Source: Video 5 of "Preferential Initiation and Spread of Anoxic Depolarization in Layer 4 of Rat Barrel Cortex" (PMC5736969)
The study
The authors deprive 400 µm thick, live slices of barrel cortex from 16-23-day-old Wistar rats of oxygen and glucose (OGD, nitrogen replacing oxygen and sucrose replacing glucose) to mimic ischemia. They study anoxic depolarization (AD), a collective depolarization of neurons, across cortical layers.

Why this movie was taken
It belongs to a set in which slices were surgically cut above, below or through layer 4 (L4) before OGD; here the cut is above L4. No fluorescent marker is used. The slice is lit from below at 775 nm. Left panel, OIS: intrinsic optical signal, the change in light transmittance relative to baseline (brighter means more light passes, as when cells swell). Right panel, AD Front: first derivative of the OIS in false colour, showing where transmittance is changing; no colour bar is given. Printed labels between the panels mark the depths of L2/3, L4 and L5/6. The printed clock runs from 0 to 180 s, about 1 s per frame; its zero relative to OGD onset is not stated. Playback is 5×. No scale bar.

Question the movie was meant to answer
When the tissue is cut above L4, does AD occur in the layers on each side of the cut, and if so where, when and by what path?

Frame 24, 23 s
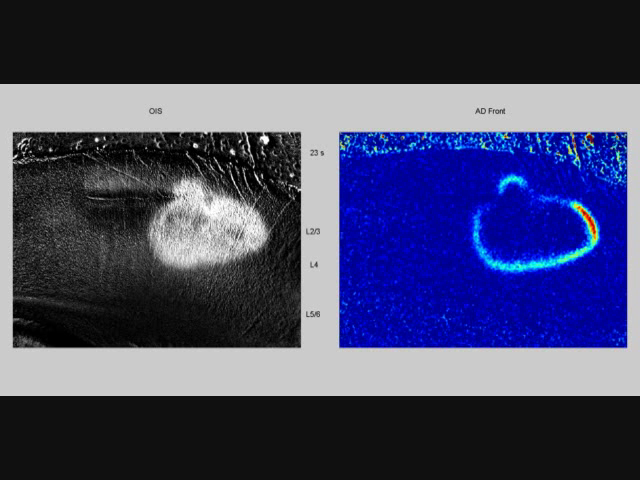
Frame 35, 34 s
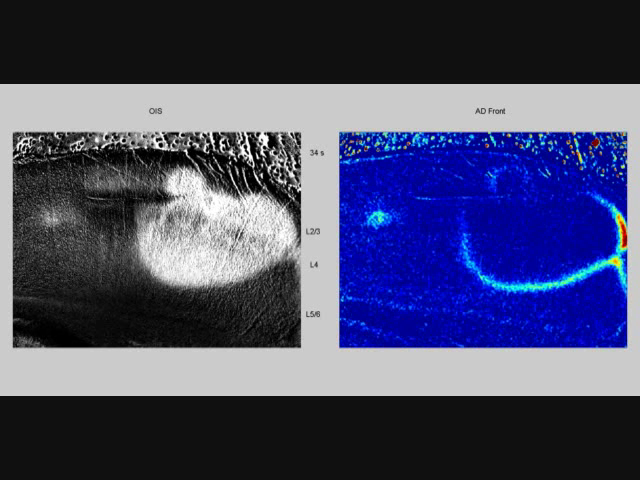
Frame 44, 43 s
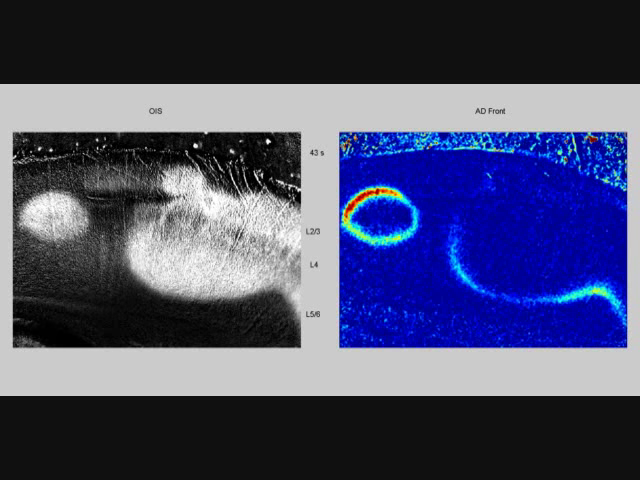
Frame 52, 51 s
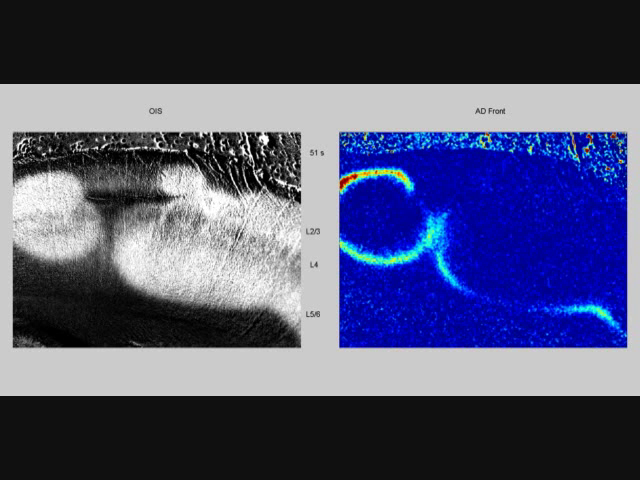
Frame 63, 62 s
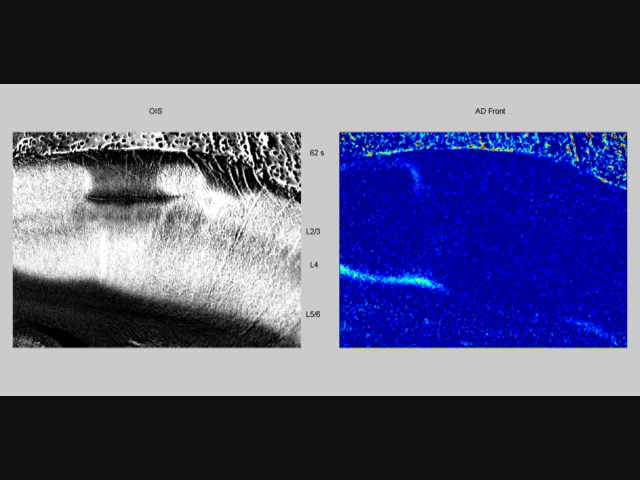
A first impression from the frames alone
AD is also slow beneath the slit, where L4 is still present. Seen: the first wave runs fast and sharp away from the slit but creeps beneath it, with a blunt, weak front at roughly a third of the lateral speed. Inference: tissue under a cut made above L4 should still contain L4, so loss of L4 cannot explain slowing on this side. A factor shared by both sides could contribute: a damaged margin, potassium and glutamate loss into the slit, or loss of connections across L4-L2/3. This weakens the reading that tissue above the cut is slow only because L4 is missing. The strong lateral edge may instead be the special one, since it was approaching another front.

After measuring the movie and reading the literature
Ischemic wave crawls through layer 4 below cut
In a rat brain slice cut just above layer 4 and starved of oxygen and glucose, the swelling wave moved at less than half its usual speed through the layer 4 tissue beneath the cut, and slow tissue also lay beside the cut in the other two cut slices filmed, though why the tissue is slow was not tested.

When a brain slice is starved of oxygen and glucose, neurons collapse in a travelling wave, and in barrel cortex that wave favours layer 4. Here a slit was made above layer 4. The first reader noted that the wave is slow not only above the slit but also beneath it, where layer 4 remains. What makes the tissue slow cannot be tested in these movies; where it is slow can.

The observation holds. At layer 4 depth the first wave moves at 0.8 mm/min under the slit and 1.97 on its far side, at all thresholds. The far side is ordinary: the paper's mean is 1.7, and the stretch is crossed before another front arrives. A second wave from the left shows the mirror image, 1.0-1.2 toward the slit and 2.1-2.7 away. The slit-side front is also blunter. The authors' own lines mark this tissue as layer 4.

Three of three cut slices have slow tissue beside the cut, on all five sides that have a reference in the same movie, though mildly below the cut in Video 6. On the layer 4 side of Video 6 speed is 0.4-0.9 mm/min within 250 um and normal beyond. Three uncut slices never fall below 1.38 in layer 4, although one shows twofold asymmetry.

Some measurements cut the other way. The first wave in this slice stays slow to about 550 um, further than the zones in the other slices, so something local, perhaps the groove and brighter column visible under the cut, probably adds to it. Layer 4 under the slit swells unusually little before the wave, which suggested poor priming, but tissue above the slit is bright beforehand and still slow, and dim layer 4 at the far left is fast. Priming is therefore not a general cause. Injury, chemical loss into the slit, lost connections and front curvature all remain.

The best reading is that some factor next to a cut slows the wave whether or not layer 4 is there, which supports part of the first reader's inference. The challenge to the paper is limited: the delay between layers reverses with cut position and nearly vanishes with a cut through layer 4, which a symmetrical cut effect does not easily produce. Still, the strip above this slit is narrow, so the 88 s delay may include some margin effect; that is inference. Figure 4A plots the asymmetry uncommented, and the text already grants lower speed around cuts. Resistance near free slice faces is a known idea. I found no paper measuring wave speed against distance from a cut. One slice per cut type limits everything here.

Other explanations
(a) The right edge is the special one because it nears another front: unlikely (0.1). The stretch is crossed before that front enters at about 34 s, runs near the paper's mean of 1.7 +/- 0.1 mm/min, and the second wave's outer edge is as fast. (b) Ordinary left-right asymmetry: possible in part (0.2). For: uncut Video 1 has 2.67 vs 5.57 mm/min and Video 3 falls from 3.1 to 1.65 along L4. Against: no uncut L4 window is below 1.38, the paper finds medial 1.8 vs lateral 1.7, p = 0.76, and both Video 5 waves slow toward the slit from opposite sides. (c) Potassium/glutamate loss into the slit: possible near the cut (0.25); 500 um reach in tens of seconds is hard (inference). Untested. (d) Loss of L2/3-L4 connections: not excluded (0.2); the Video 7 slow zone flanks a within-L4 cut on both sides. (e) Damage specific to this slice (a groove and brighter column beneath the cut in the DIC image): plausible (0.4) for the unusual depth. (f) Front curvature on rounding the slit end: could add some slowing; not modelled (0.2). (g) Threshold or display artefact: rejected; speeds agree at 30-70% of each pixel's amplitude and the derivative panel agrees. Factors can coexist, so values do not sum to 1.

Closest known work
Nearest, opened: PMC5736969 (source) - same data, plots the contours, reports lower speed around cuts, and attributes layer delays to loss of L4 drive. Left as new: the slowing is measured in L4 tissue too, and its reach is given in um. PMC9410770 (opened passages): slice model in which cells near the oxygenated bath resist spreading depolarization and which warns that slice-surface damage may alter propagation; similar idea, but outer slice faces, not a slit, and resistance depends on oxygen, absent here. PMC6305551 (opened passages): OGD swelling in barrel slices, same preparation, no cut experiment in the passages seen. PMC10034194 (opened passages): neonatal AD, no cut experiment in the passages seen. PMC5602748 (search opening only): velocity and susceptibility typically correlate. PMC5993812 (search opening only): electric-field control; different. Seven searches found no paper measuring AD speed against distance from a cut; paywalled and older work was not reachable.

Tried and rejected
Printed layer labels as depth markers: rejected, cortex curves down to the right; Fig 4A lines used instead. Fixed-intensity arrival map replaced by per-pixel half-maximum. Coarse boxes in Videos 6 and 7 mixed distances and suggested almost no slowing in Video 7; distance bins replaced them. Pre-AD dimness as the general cause: came out against. Horizontal row speeds below L4 on the right discarded because the front there is oblique. Some bins near wave collisions give inflated maxima (up to 3.2 mm/min below the Video 6 cut) and were read by median. Not done: Video 2 (five-movie limit), the dark box in Videos 6 and 7, a same-layer reference for the strip above the Video 5 slit, layer-matched references in L2/3 and L5 of uncut slices, curvature model. Uncut L4 windows follow an approximate straight line. Amplitudes are clipped display values.

